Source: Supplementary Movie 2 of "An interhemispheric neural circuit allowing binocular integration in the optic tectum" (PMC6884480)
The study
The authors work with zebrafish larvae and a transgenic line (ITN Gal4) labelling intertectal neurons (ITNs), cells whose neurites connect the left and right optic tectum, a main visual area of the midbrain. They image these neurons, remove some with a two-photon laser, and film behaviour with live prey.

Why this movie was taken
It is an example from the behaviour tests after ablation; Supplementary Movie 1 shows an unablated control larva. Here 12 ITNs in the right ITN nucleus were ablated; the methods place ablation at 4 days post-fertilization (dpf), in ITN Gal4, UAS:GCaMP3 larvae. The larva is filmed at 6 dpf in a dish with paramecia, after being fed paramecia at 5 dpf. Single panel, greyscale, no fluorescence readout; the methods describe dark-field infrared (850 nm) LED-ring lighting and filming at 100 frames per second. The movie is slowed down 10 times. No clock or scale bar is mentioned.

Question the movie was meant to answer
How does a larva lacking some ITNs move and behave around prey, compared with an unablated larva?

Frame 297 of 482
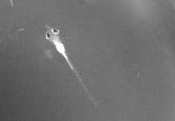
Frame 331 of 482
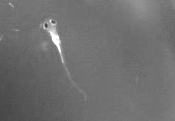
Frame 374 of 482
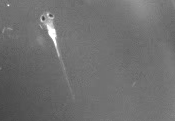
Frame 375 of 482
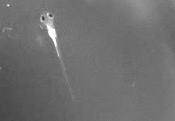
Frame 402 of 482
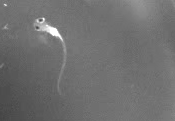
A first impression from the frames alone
The pass-by bout may be a misaimed capture attempt directed at the prey's earlier side, not just a missing strike. The paramecium glides across the snout to the left before the larva moves. The larva then makes one of its stronger forward bouts of the hunt. Its rear tail hooks toward the original, right-hand prey side (316, 329) and its head yaws about 10 degrees away from the prey while its eyes stay angled inward. One reading is a lunge or approach released on outdated prey-side information, as might happen if position is not handed from one tectum to the other. That would be a mislocalization failure, distinct from never releasing a strike. No mouth opening is resolved, and an ordinary abort or miss looks similar.

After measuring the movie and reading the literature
Young fish turns away as prey slips past
In one young zebrafish with some midbrain connecting cells removed, prey slid across the nose to the left and one swim then turned the wrong way, to the right, at the speed of an ordinary approach rather than a strike.

The tests that would decide this are missing: no control with prey crossing the midline, no second ablated larva, no view of the jaw or of depth. The cause of the turn is therefore untested, and everything below concerns one larva and one hunt of 11 bouts.

A hunting larva brings prey to the midline by small turns and approach swims, holds its eyes converged, then strikes. This larva, with 12 right intertectal neurons removed, never strikes. The first reader asked whether one late swim was a strike aimed at the prey's old position.

The geometry is real. The paramecium crosses the snout near frames 291-306 and is 32-42 degrees left by frame 326. Two bouts follow, not one. The first turns only 2.7 degrees right, too little to rely on. The second turns 9-10 degrees right, well above resting noise, and carries the head past the prey. So 1 of 11 bouts clearly turns the wrong way. Turn size had followed prey direction over the first nine (r=0.87), but those never sampled prey far to the left.

The lunge is not supported. Peak speeds of 0.90 and 1.48 pixels per frame lie within the earlier bouts' range (up to 1.49). The same measure picks out the control capture swim, at 3.12, and scaling by eye separation keeps the gap, 0.184 against 0.359. The rightward tail hook occurs in 8 of 9 earlier bouts. Against this reading, the second bout ties as the fastest of the hunt, and the standard is a single capture swim.

The nearest known result fits. Bouts losing both distance and orientation occur in 37% of aborted hunts, and steering goes awry in the last three bouts before quitting. Bout 11 is the only one of 11 with both gains negative. Two facts fit less well: the first late bout still gained distance, and the eyes stayed converged about 0.75 s, against the reported 0.35 s. No other target was detected to the right.

A lesion effect on steering remains possible. Removing certain right tectal cells biases J-turns right. But this larva later turns 63 degrees left, and the paper's turn angles, re-mapped to lesion side, do not differ, although that plot ignores prey side.

The paper reports the missing strike, but not, in what I read, the crossing or the away-turning bout. What is left as new is one such bout after a crossing, which is weak. I score it low.

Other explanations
(1) Capture attempt misaimed at the prey's old side (about 4%). For: eyes converged, bout 11 ties as fastest. Against: about half the control capture speed; hook shared by 8 of 9 earlier bouts. The standard is one capture swim in another larva, the jaw is not resolved, and a slow suction attempt cannot be excluded by speed.
(2) Stale or right-biased APPROACH steering linked to loss of right ITNs (about 12%, as a contributor). For: bout 11 has the wrong sign >200 ms after the crossing; ablating right anterior tectal cells biases J-turns right. Against: 1 of 11 bouts; earlier right turns are explained by prey on the right; the larva does make a large left turn at 402 with prey behind-left; the paper's turn angles, re-mapped to lesion side, do not differ (Supplementary Fig. 4g, p=0.1713). That plot does not score sign against prey side, so it weakens but does not settle this.
(3) Avoidance of a very near object (about 6%). For: prey beside the left eye. Against: eyes converged, no C-bend.
(4) Switch to another target (about 2%). Tested: within 75 px no free object was detected to the right at 300, 314, 326 or 338; others lie left, at +22 to +94 deg. Faint or out-of-focus prey could be missed. Paper: switches are rare.
(5) Codec or tracking artefact (<1%): checks.

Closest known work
PMC6557330 (opened, passages), nearest: negative distance-and-orientation-gain bouts mark aborted hunts, with eye divergence within 0.35 s. Same: bout 11 meets the double-negative criterion. Differs: nucleus isthmi study; the eyes stay converged longer here; bout 10 does not meet the criterion.
PMC6930116 (opened, passages): bout angle follows prey position and velocity, and this goes awry in the last three bouts before quitting. No ITN lesion.
PMC7550190 (opened, passages): ablating large-dot cells in right anterior tectum biases J-turns right, and intertectal inhibition is proposed to correct small displacements of prey from the midline. Differs: other cells, initial J-turns.
PMC3650304 (opened, passages): graded ~30 Hz approach pattern distinct from the capture swim.
PMC6884480 (opened): source.
What is left as new: only that one such bout followed a midline crossing in one ITN-ablated larva.

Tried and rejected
First pupil tracker merged the eyes, replaced. Control body-blob speed jumped, replaced by eye-midpoint speed. The control tracker lost the eyes only in frames 224-234, after the capture swim, so the speed standard is unaffected. Pixel scale: no scale bar; eye separation is 8.05 px here and 8.70 in the control, but eye-to-body-blob-centre distance is 16.55 and 14.34, so the two scalings disagree in direction; either leaves the control capture swim about twice bout 11 or more. Earlier bouts were checked for negative gains: 90 and 181 had negative orientation gain and 289 negative distance gain, so a single negative gain is not unusual in this hunt. Prey centroids at ~186-306 are pulled toward the head. Pupil angles are noisy in frames 1-12 and after 402. Jaw and depth cannot be seen. View assumed dorsal and unmirrored.

